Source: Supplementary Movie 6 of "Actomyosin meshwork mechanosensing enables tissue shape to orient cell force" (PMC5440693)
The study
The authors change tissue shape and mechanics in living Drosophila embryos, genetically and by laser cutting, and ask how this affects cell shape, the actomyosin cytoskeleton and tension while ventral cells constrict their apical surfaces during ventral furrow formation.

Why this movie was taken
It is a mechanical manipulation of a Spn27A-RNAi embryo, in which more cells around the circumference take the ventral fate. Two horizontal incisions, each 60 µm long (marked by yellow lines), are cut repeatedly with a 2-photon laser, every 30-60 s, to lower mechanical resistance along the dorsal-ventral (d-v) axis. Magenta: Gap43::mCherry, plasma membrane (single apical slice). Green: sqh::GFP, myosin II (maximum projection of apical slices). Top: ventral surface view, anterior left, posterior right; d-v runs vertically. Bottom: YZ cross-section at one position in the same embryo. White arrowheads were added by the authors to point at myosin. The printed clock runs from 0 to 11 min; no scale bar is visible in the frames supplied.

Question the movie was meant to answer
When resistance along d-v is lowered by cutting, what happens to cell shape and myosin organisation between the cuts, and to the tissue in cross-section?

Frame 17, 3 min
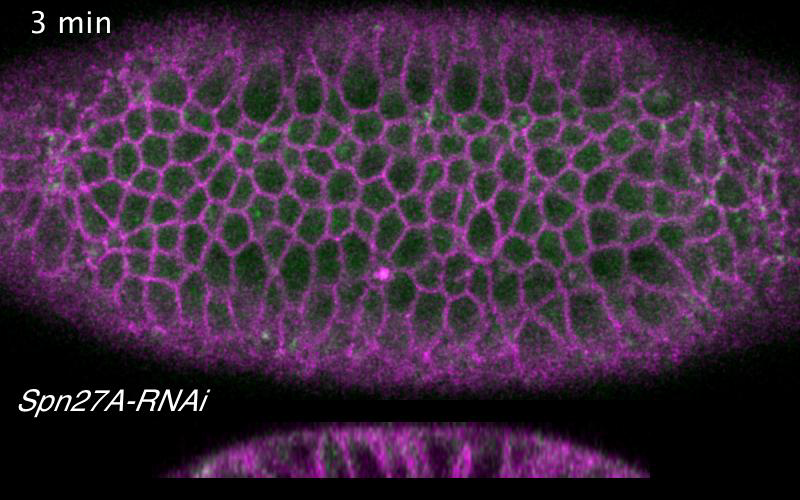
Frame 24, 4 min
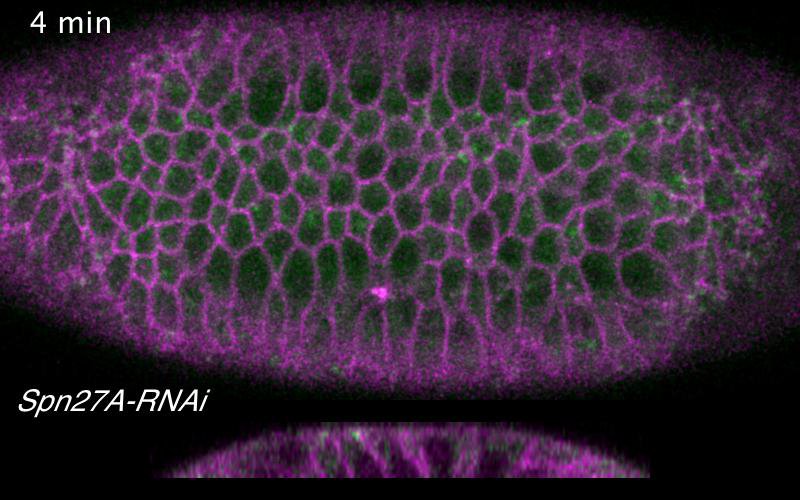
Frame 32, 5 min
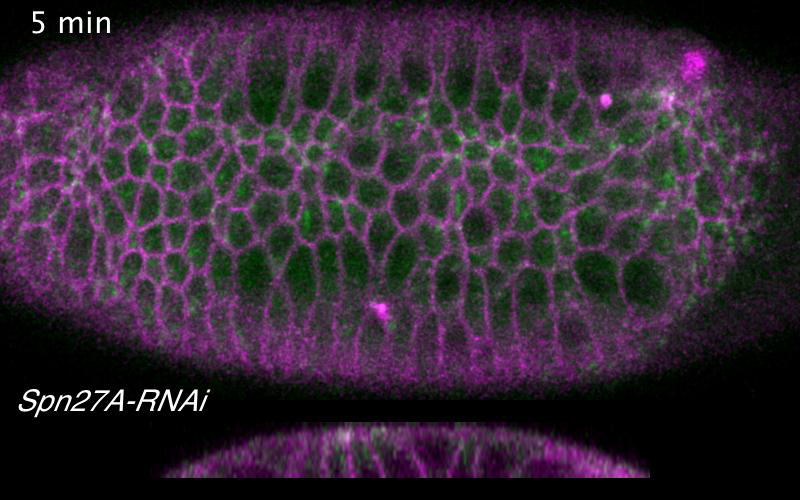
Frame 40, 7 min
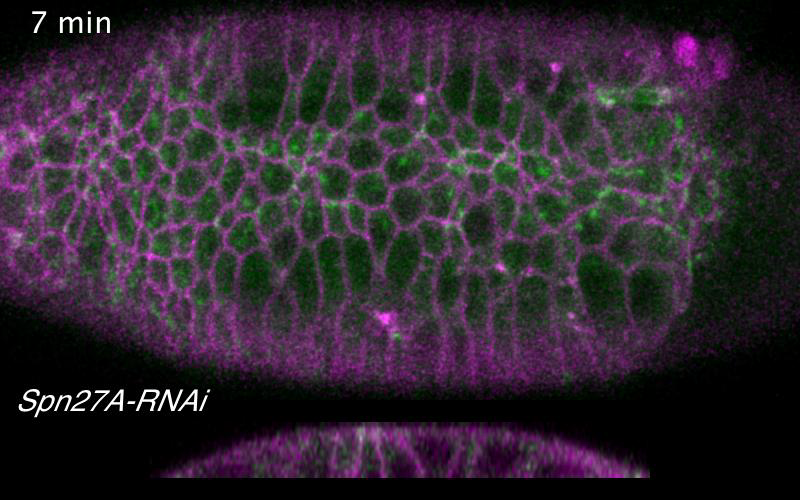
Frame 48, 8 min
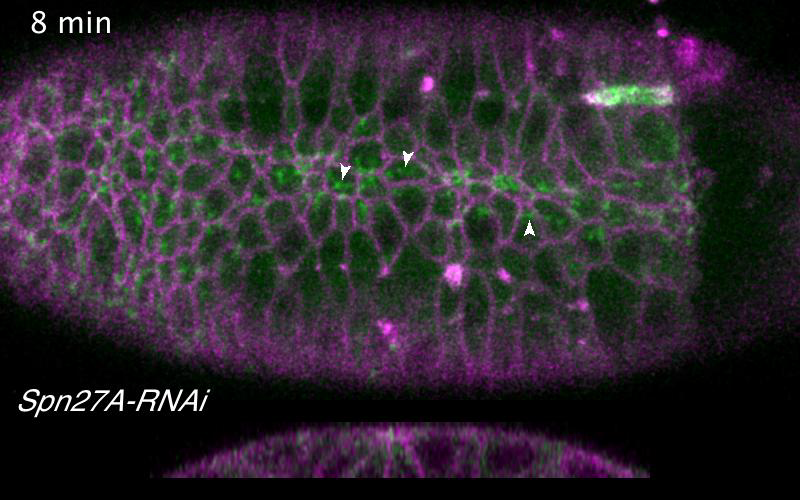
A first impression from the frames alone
The single myosin band starts beside one incision, moves inward and ends tilted, rather than forming midway between two equivalent cuts. Frames: from frame 17 Sqh foci are densest in a loose row just inside flank A. The active row is deeper in the strip by frame 40. By frames 53-62 it is one narrow line that tilts toward flank B posteriorly and is not parallel to the incisions. No matching row forms inside flank B. Inference: one line is selected from a broad contractile field. The choice could reflect unequal cut damage, force balance, wound-induced Rho activity at the first edge to open, or residual Toll patterning. Lowered d-v resistance alone predicts an orientation, not a single off-centre starting line.

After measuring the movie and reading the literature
Myosin starts off-centre, then gathers into one line
Between two laser cuts in one fly embryo, contractile myosin appears first near the cut that opened first, and the line that forms later lies on average near mid-strip, centred on cells that began further from that cut.

The tests that would give a cause - one-sided cuts, displaced cuts, Snail staining, a Rho sensor - cannot be run on these files. What follows is description of one embryo, with one companion.

The reader was right that myosin begins unevenly. From about frame 9 foci gather inside flank A; in frames 13-22 they cover 7.0% there and 2.7% inside flank B, in 13 of 14 position bins, from near-equal baselines. The zone moves inward and ends as a line tilted 8 degrees.

The end point needs narrowing. On average the line is 8 px from the cuts' midpoint, but its anterior end remains 37 px towards A. Flank B is not empty: weaker rows appear from frames 20-25. In Movie 7, the other cut embryo, an early bias to one cut repeats (11.7 v 6.9% at frame 20), but rims on both sides form fibres and the band ends beyond the lower cut as the field drifts. Mid-strip ending is therefore 1 of 2.

Which cells make the line? Of 60 tracked to frame 52, eight lie on the band: none of eight edge cells (y115-135), one of eight from y135-155, five of seven from y155-175, two of six from y175-195. Edge cells failed to constrict (area 1.27 times by frame 46); the inner groups shrank to 0.56-0.63. This favours the reader's own refuting test, but not cleanly. The myosin ridge is continuous in time, a membrane travels with it in cross-section, edge-cell foci area did not fall, and both surviving frame-25 foci reached the band. Projected myosin over a single membrane slice can also displace tilted cells from their own myosin.

The cause of the bias is open. Cells at cut A had grown 1.35-fold by frame 9 when those at B had not changed, evening out to 1.76 and 1.60 by frame 17 (six cells each, imperfectly mirrored). That fits A opening first. Tissue beyond the cuts also leans the same way, partly at baseline, which fits patterning or roll. Uncut embryos show a broad field.

The paper describes orientation and wedge shape; Fig. 4c pictures the shift without comment. Mechanical selection of linear chains is published (PMC8284804). What remains is a small, single-embryo case that early myosin need not mark the final line.

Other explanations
1) A opened first or was cut more effectively, by tension release or wound signalling. For: cells at the A cut had grown 1.35-fold by f9 (1026 to 1390 px, n=6) when those at B had not (898 to 904, n=6), matching foci onset; by f17 1.76 v 1.60. Against: bins are not exact mirrors; no rise outside A (y50-90: 2.9 falling to 1.5%); the saturated scar appears only from about f37-39 (a check and supplied frames). About 0.4 for the early bias.
2) Residual Toll/Snail asymmetry or roll. For: tissue beyond the cut ends leans the same way (posterior f15-22 8.9/7.1 upper v 4.5/4.8 lower; anterior 6.8/7.7 v 4.5/5.8); Spn27A-RNAi is partial. Against: the baseline already leans; one posterior mid bin is 8.2. About 0.35 for the bias, 0.25 for the final line.
3) The same edge cells carried inward as a cable. For: continuous ridge and YZ streak, membrane motion, 2 of 2 surviving f25 foci in the band. Against: 0 of 8 y115-135 cells in the band. About 0.25 as the main source.
4) Imaging artefact. For: B side is 5-8% dimmer. Against: normalised foci keep the bias, baseline near equal. Below 0.05 for the bias; parallax remains a live risk for cell fates (about 0.3).

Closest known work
PMC8284804 (opened, passages) is nearest: constriction chains follow tensile-stress lines, cross or go around weakened zones, and (citing Yevick) form around an ablated hole. Same: mechanical feedback selects linear chains. Different: not a widened field between two parallel cuts. Left as new: the off-centre start, later gathering and cell origins in this one embryo. PMC5440693 (opened): same experiment, reports orientation only. PMC7054018 (opened, passages): graded contractility gives d-v force imbalance; fibres align with surrounding mechanics. PMC3774731, PMC6006163: abstract openings only. PMC5450837 (Heer 2017) not available, unchecked.

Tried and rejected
Dense optical flow for cell fates: under-read membrane motion; its zero round-trip error is circular. TV-L1 version returned nothing. Replaced by watershed overlap tracking, checked by eye only; no independent error rate, and arrowheads from f44 can corrupt it near the band. Nearest-peak foci tracking: too few survivors. Per-cell foci area: no separation of y115-135 from its neighbours. My first conclusion that both cuts opened equally is withdrawn: true at f17, not at f9. 'Re-expansion' of edge cells is also withdrawn. Ridge values at x>580 are the saturated scar and excluded.

